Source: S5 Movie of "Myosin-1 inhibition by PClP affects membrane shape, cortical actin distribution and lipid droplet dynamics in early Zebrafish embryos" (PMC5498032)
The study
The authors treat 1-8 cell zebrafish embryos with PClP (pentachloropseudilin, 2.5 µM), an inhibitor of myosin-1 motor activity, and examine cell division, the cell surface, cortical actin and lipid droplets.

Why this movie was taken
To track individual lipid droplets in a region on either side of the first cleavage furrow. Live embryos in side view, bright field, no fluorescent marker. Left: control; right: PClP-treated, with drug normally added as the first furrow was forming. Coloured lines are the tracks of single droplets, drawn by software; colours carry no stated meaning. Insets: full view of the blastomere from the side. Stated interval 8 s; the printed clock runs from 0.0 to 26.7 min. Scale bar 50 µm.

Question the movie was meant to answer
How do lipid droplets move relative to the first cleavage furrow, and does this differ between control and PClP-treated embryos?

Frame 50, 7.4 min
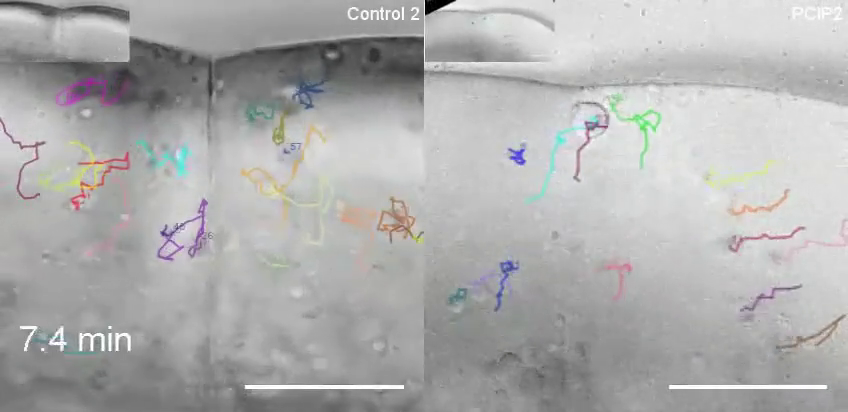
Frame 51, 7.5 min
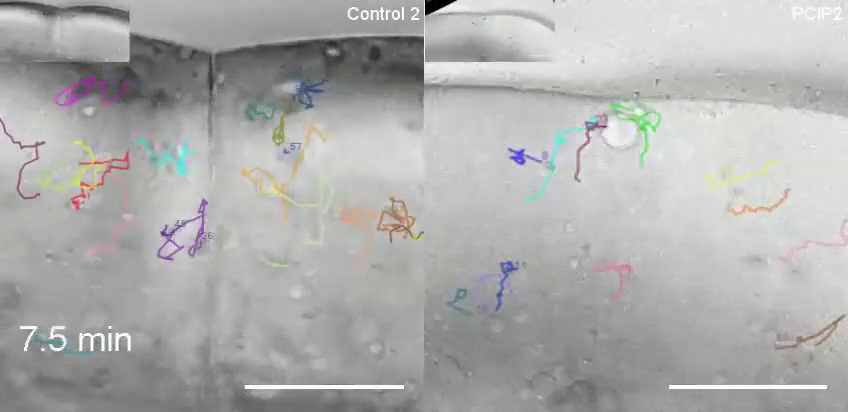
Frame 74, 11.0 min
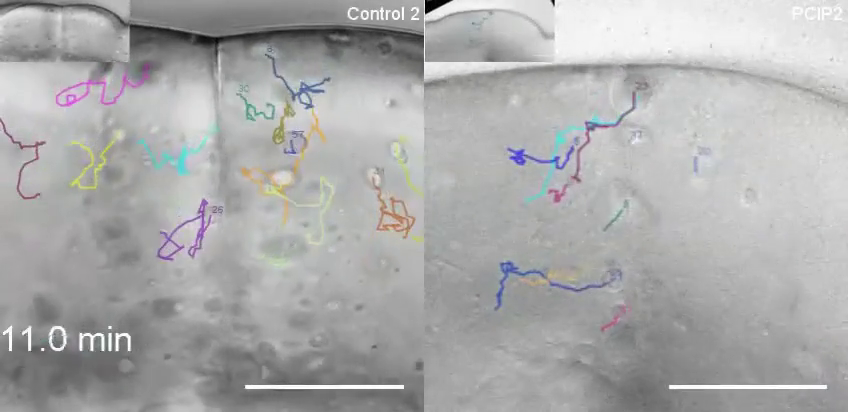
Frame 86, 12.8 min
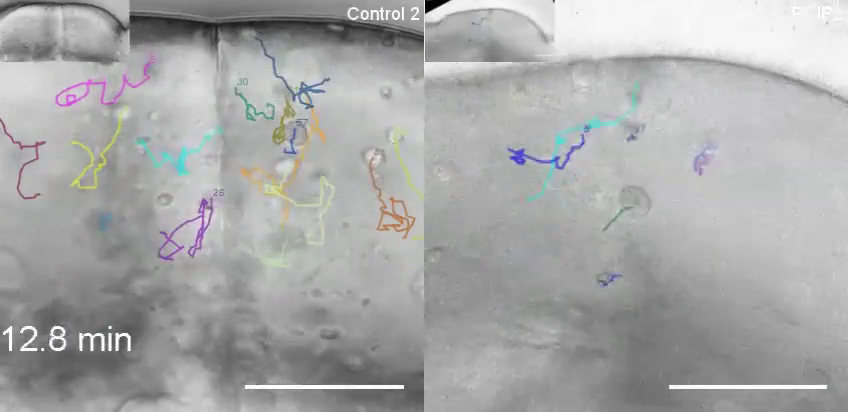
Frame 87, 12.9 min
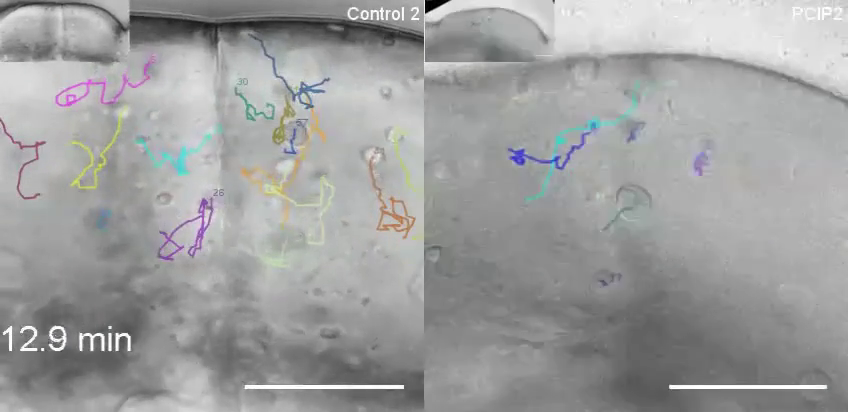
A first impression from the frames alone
Treated droplets gather into a column at the division plane while the furrow disappears, and the column outlasts it. Seen: as the indentation flattens (about 5.7-11 min), droplets move inward. Droplet 31, nearly still before, runs about 30 µm toward the former furrow plane (up to about 0.2 µm/s) and then stops. A loose vertical column under the crown persists for over 10 min with no clear furrow. Inference: the gathering does not need a lasting furrow. Cortical relaxation may drive converging cytoplasm, or a leftover midplane microtubule array may collect and hold droplets. Holding after the flow wanes is not explained by flow alone. Tilt around 7.5 min adds passive shift, but the slow run of 31 comes later and its neighbour 19 barely moves.

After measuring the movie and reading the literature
Droplets collect where a drug-dissolved furrow was
In a zebrafish embryo treated with a myosin-1 blocker, fat droplets drift to the first division plane as its surface groove fades and many stay lined up there, which the source paper itself reports, plots and calls clump formation.

First the limits: no tracer, membrane or microtubule marker exists here, registration to the yolk was not done, and my notch trace failed. The cause of the gathering is untested.

In this one treated embryo the first groove fades and droplets end up in a loose vertical row beneath it. Of 9 droplets followed, 8 approach the plane and 1 does not (by eye). Droplet 31 sits still, then travels about 33 µm over frames 54-84, while the large crown droplet shifts about 3 µm. Unmarked texture converges at frames 29-38, clearly on the right and weakly on the left. At frames 51-70 both sides move right, so part of the later movement is shared drift or tilt.

Gathering is visible in all four other movies opened, but S1 is this same embryo (inset correlation 0.96-0.98), leaving at most three more. My texture score supports it in S6 and misses it in S4. The S1 match exposes a problem: frames 31-103 span 10.7 min on this clock but 27.6 min at S1's interval. S1 agrees with the ages in Fig 2A, so the 8 s interval is the more doubtful, by inference. Speeds and 'over 10 min' are uncertain 2.6-fold.

The reader's inference is weaker than the observation. Controls also lose the surface groove while the partition remains, and treated insets keep a faint midplane line at frames 98-140. In S4 the line fades and the clump stays, so a row outlasting a visible furrow is plausible. The S6 control builds a row against its intact furrow, so a row is not unique to the drug. Holding is unresolved: mean flow is about zero late on, yet a droplet still moves in at frames 150-170 and speed nears zero only after about 30 min in S7B. Converging cytoplasm is my preferred carrier; a residual partition or microtubule array stays open.

The core finding is in the source paper: accumulation until the furrow is no longer detected, arrows at the dissolving furrow in Fig 2, montage, Nile red and kymograph in Fig 5, distance to the furrow in S6D, and arrows on this movie's own tracks in S7D. S1 Text names a streaming motion of unknown cause. PMC4650301 describes droplet states and microtubule-independent recruitment. Real, already reported, low in novelty; the by-product is the timing conflict.

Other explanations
1. Residual septum, membrane or cortex catches droplets (about 30%). For: midplane line at frames 98-140; the control row hugs an intact furrow. Against: in S4 the line fades by about 29 min while the clump stays; the line may be the droplets themselves. Needs a membrane marker: not available.
2. Leftover furrow microtubule array gathers and holds droplets (about 12%). For: the array is known in this embryo and persists in furrow maturation. Against: droplet recruitment to the blastodisc is microtubule-independent, though motility is affected. Needs a microtubule marker: not available.
3. Drift, tilt or registration alone (about 8%). For: both sides move right in frames 51-70; jumps. Against: droplet 31 closes on the crown droplet; the right side moves left earlier.
4. Projection of droplets at different depths (about 5%). Against: the top view shows a line along the dissolving furrow; Nile red clumps.

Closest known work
PMC5498032 (opened; source and nearest): same embryo, same tracks, same streaming to and clumping at the dissolving furrow; mechanism left open. PMC4650301 (opened): active and inactive droplet states and actomyosin-dependent, microtubule-independent recruitment to the blastodisc cortex; no PClP or midplane column in the passages read. PMC2686166 (opened): furrow microtubule array and germ plasm at furrows; relevant only to rival 2. Left as new: nothing biological; only the timing conflict and the note that a control also forms a row.

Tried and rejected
Automatic notch-depth tracing failed because the drawn tracks capture the edge detector. Texture enrichment in S4 PClP misses the visible clump (0.55-0.86; sham axes 0.5-3.6), so the metric is weak and its agreement elsewhere counts little. Coarse patch flow was biased to zero by fixed background and replaced by feature matching. My earlier statement that droplets are nearly immobile while the row persists is withdrawn: it confused zero mean flow with immobility.

